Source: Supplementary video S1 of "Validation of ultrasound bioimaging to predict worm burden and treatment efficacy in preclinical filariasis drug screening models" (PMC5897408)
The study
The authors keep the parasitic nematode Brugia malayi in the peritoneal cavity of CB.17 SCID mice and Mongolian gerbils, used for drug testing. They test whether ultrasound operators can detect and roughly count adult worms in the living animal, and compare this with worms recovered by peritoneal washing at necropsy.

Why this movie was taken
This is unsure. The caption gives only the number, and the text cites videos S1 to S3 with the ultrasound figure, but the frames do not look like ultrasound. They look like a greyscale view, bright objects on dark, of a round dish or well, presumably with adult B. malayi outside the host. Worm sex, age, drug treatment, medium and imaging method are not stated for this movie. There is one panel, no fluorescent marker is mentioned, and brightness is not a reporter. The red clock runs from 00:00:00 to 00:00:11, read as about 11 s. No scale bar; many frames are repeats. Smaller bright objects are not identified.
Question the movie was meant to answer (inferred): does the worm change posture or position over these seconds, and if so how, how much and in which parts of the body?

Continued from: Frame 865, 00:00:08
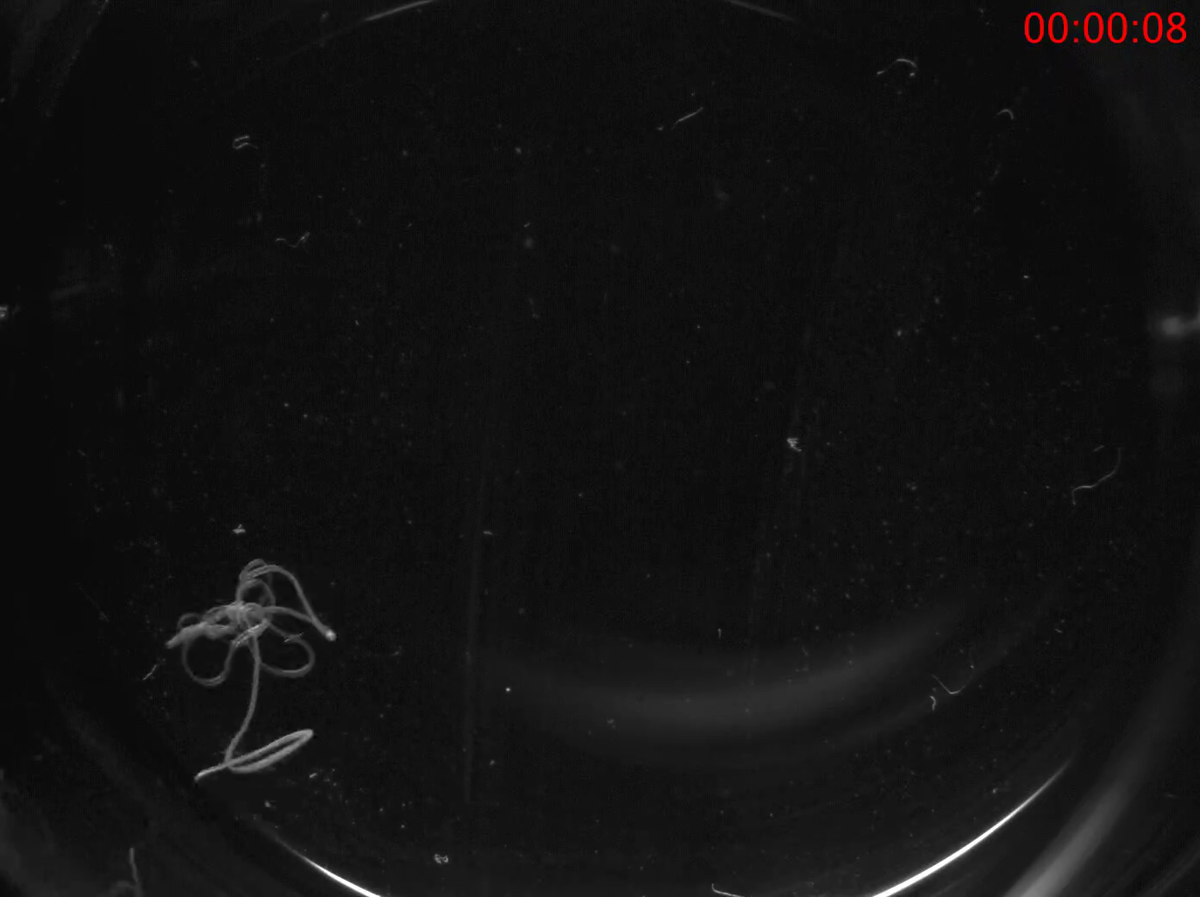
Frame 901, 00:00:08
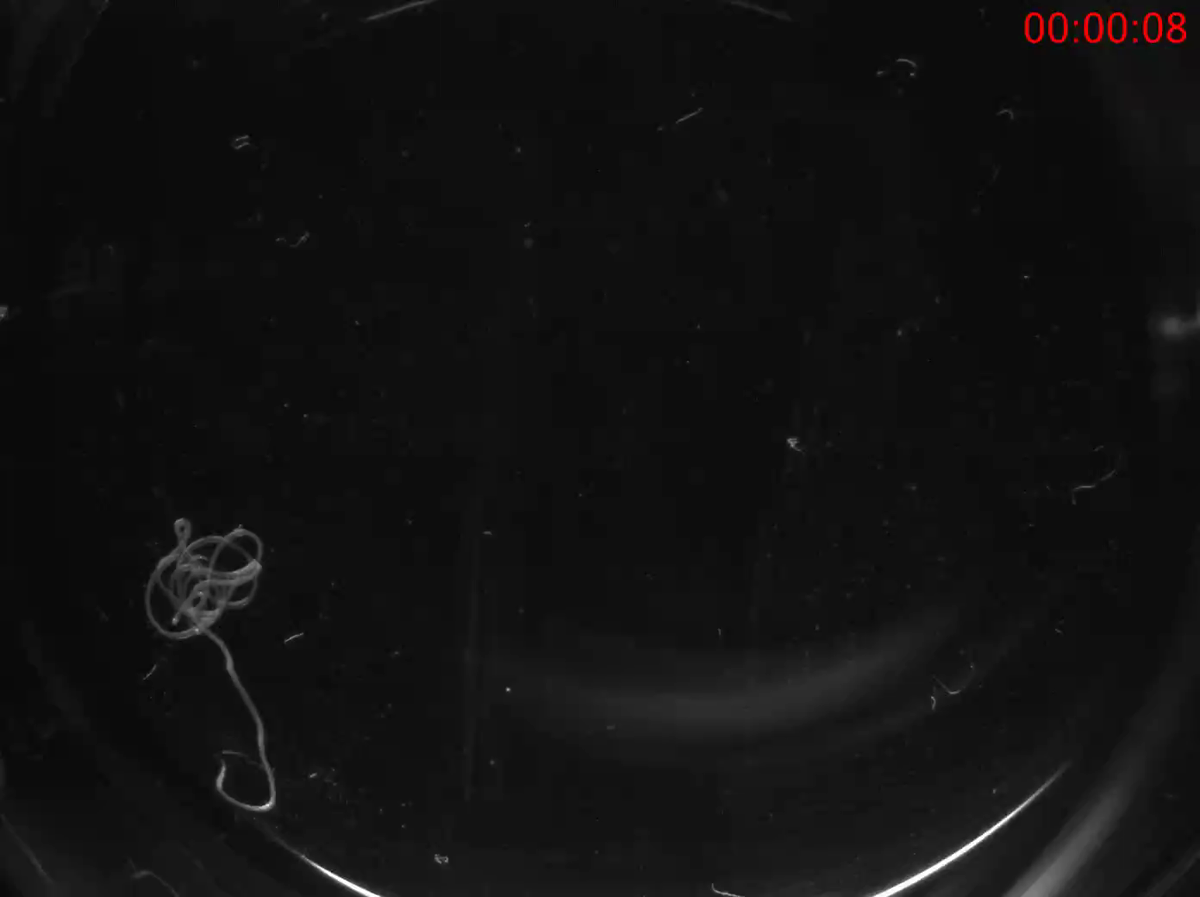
The worm throws its long end away from the knot and brings its hook back curving the opposite way. The tilted loop first opens into a round hook. The end then reaches toward the dish wall, almost straight up to a narrow hairpin, which gives way to a fold on the other side, opens into a V and ends as a U. The fold stays near the tip, so no tip-to-base wave is evident.

Opposing muscle may have taken over, but the reversal passes through a narrow shape that could be a bent loop seen edge-on. If the body rolled, the same side could have kept contracting, so I leaned too heavily on apparent reversals as proof of alternating muscle.

The knot spreads into petals, then stacks and packs into a rounder ball slightly farther from the extended end, perhaps partly recoiling from the throw. A small ring persists at its edge while other loops rearrange, and is probably the tiny coil, though another tight turn lies near the knot's base.

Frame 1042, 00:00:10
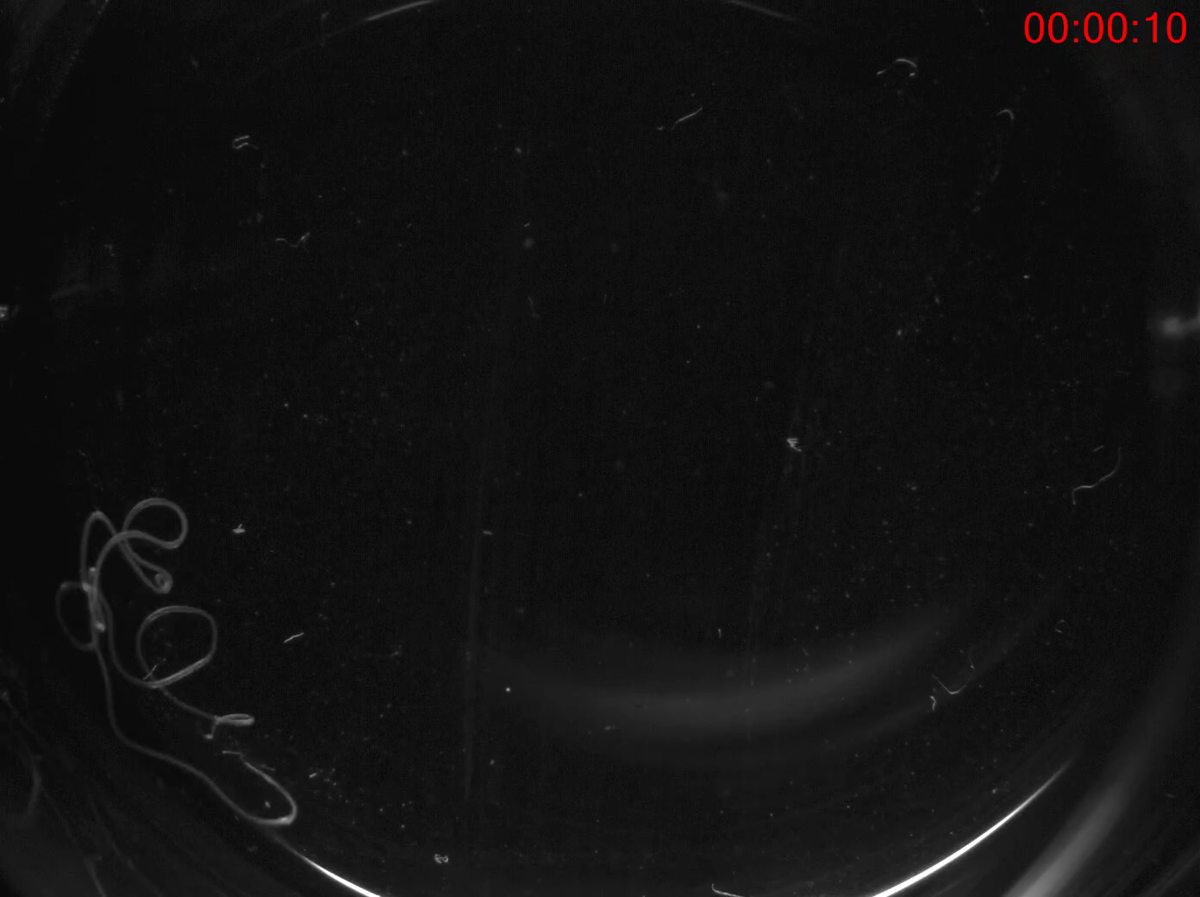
The worm relaxes its knot almost completely, so the strands were held by their own bending, not tied. In about 1.4 s, the knot spreads into a chain of loops, packs once more, then falls open into a few separate loops closer to the dish wall.

The tiny coil stays tight through most of this, with two strands leading away from it into wide neighbouring loops, and it appears again in the opened chain as a tight curl at the end of a fold with a strand on each side. It is therefore probably a tightly wound mid-body region. A second free end first emerges from the packed knot as a curl, then reaches out as a thin strand with a tilted loop at its tip. With the long end, that makes two ends, which fits one worm, though a crossing could still mislead.

The long end meanwhile closes into a loop at least three times, opening between them to a narrow hairpin or an almost straight reach, and once with a counter-bend near the knot. It then makes a nearly straight reach and a new hairpin on the other side. Local, graded muscle activity, perhaps with body rolling, would explain this alongside the sustained contraction in the coil.

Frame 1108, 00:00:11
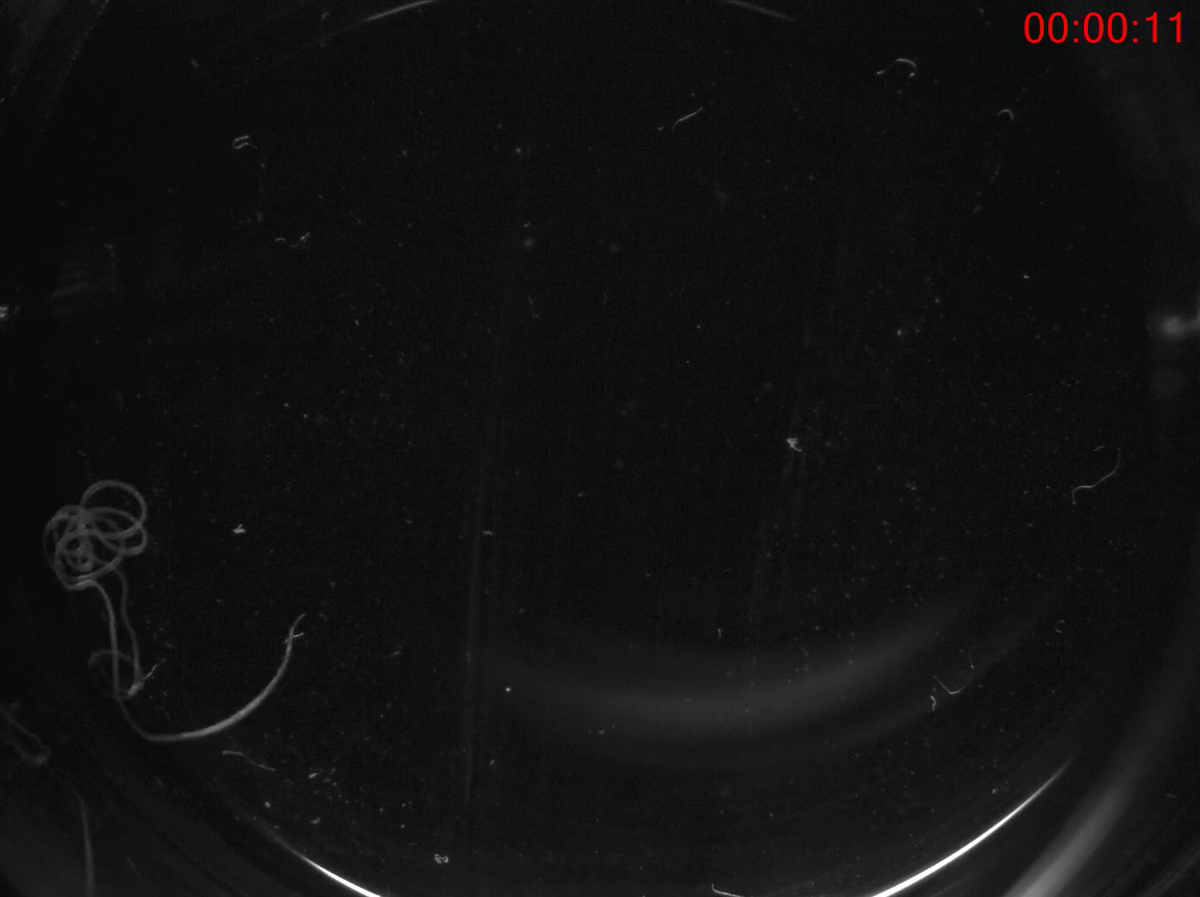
The worm rewinds the middle it had just relaxed, so that loosening was one phase of ongoing activity, not fading tone. The open loops first draw into a twisted chain, then stack into coils, and finally pack into a compact ball. The body-wall muscle there probably regains one-sided contraction along much of its length, although many crossings hide the details.

The long end meanwhile folds sharply inward, hooks, and reaches out almost straight along the dish wall. A hairpin then forms behind its tip, opens into a J and spreads into a wide arc, with its strongest bend now nearer the knot. The curve keeps the same direction through several successive images, so this fits contraction spreading from tip to base, without a switch of sides. The forked tip is probably overlap with a fixed fragment.

A second slender strand still hangs below the ball and curls beside the long end, consistent with one worm's other end. The tiny coil is seen edge-on at the end of a fold as the chain twists, but cannot be followed once the loops stack, though a small ring inside the ball may be it.

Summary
The worm, presumably an adult *Brugia malayi*, bends by contracting longitudinal body-wall muscle against a pressurised body cavity and elastic cuticle. In nematodes generally, excitatory and inhibitory motor neurons set which side shortens. Here the worm rebuilt its posture throughout the roughly 11 s, while nearby particles stayed put, so its own muscle, not flow, drove the movement.

Its middle looped, packed and reopened from the first second. The long end curled in and reached out again and again, about three times in the second around 3 s, and sometimes turned its tip the opposite way, as at 5 s. A slimmer second end swept out independently between about 1 and 4 s and showed again later. By 7 s the long end pointed toward the opposite side and the middle had opened into wide loops. The knot fell almost fully open near 10 s and had rewound by 11 s, so it was never truly tied. A tiny coil in the mid-body, with a strand entering on each side, stayed wound whenever it could be identified, until past 10 s.

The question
Yes: the worm changes posture strongly and continually, and the movie answers that part clearly. The long end moves most, from the inward curl at 2 s to the arch at 5 s, the J on the other side at 7 s and the wide arc at 11 s. The middle coils and uncoils, while the tiny coil changes least. Position changes less: the knot stays in one region through 7 s, begins to shift around 8 s, and ends along the dish wall about a fifth of the field's width away. The movie answers "how" only partly, because separate images come at best about every 0.05 s, and crossings, body rolling and repeated frames hide the direction and speed of bends. Head and sex remain unknown. Two free ends and a mid-body coil fit one worm, though crossings prevent proof.

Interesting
1. One tiny coil stays tight while the loops on both sides of it open. Because the body runs in and out of it, it is probably a short helix in the mid-body, not a male's coiled tail. Sustained local contraction, or strands caught on each other, could hold it. I am fairly sure of its place and persistence, but not of the cause. A drug that relaxes the body wall should open a coil held by contraction; emodepside causes flaccid paralysis in adult *B. malayi* (PMC6779273).

2. The long end curls and extends repeatedly, but no regular wave along the body is resolved. Only the last arc, near 11 s, could be followed spreading from tip toward knot. Other work calls adult *B. malayi* movements often irregular and chaotic (PMC11161659), so this may be real rather than poor sampling. Confidence is moderate. Two-camera, high-speed tracking of curvature, with the head identified by anatomy, would test it.

3. The worm changes place only late, after much writhing with little net travel. The shift begins while its long end reaches to the dish wall, so wall contact may give it purchase, though recoil from throwing its end is possible. The shift is clear, the cause a guess. Comparing single worms in open fluid, against walls and among pillars would test it.

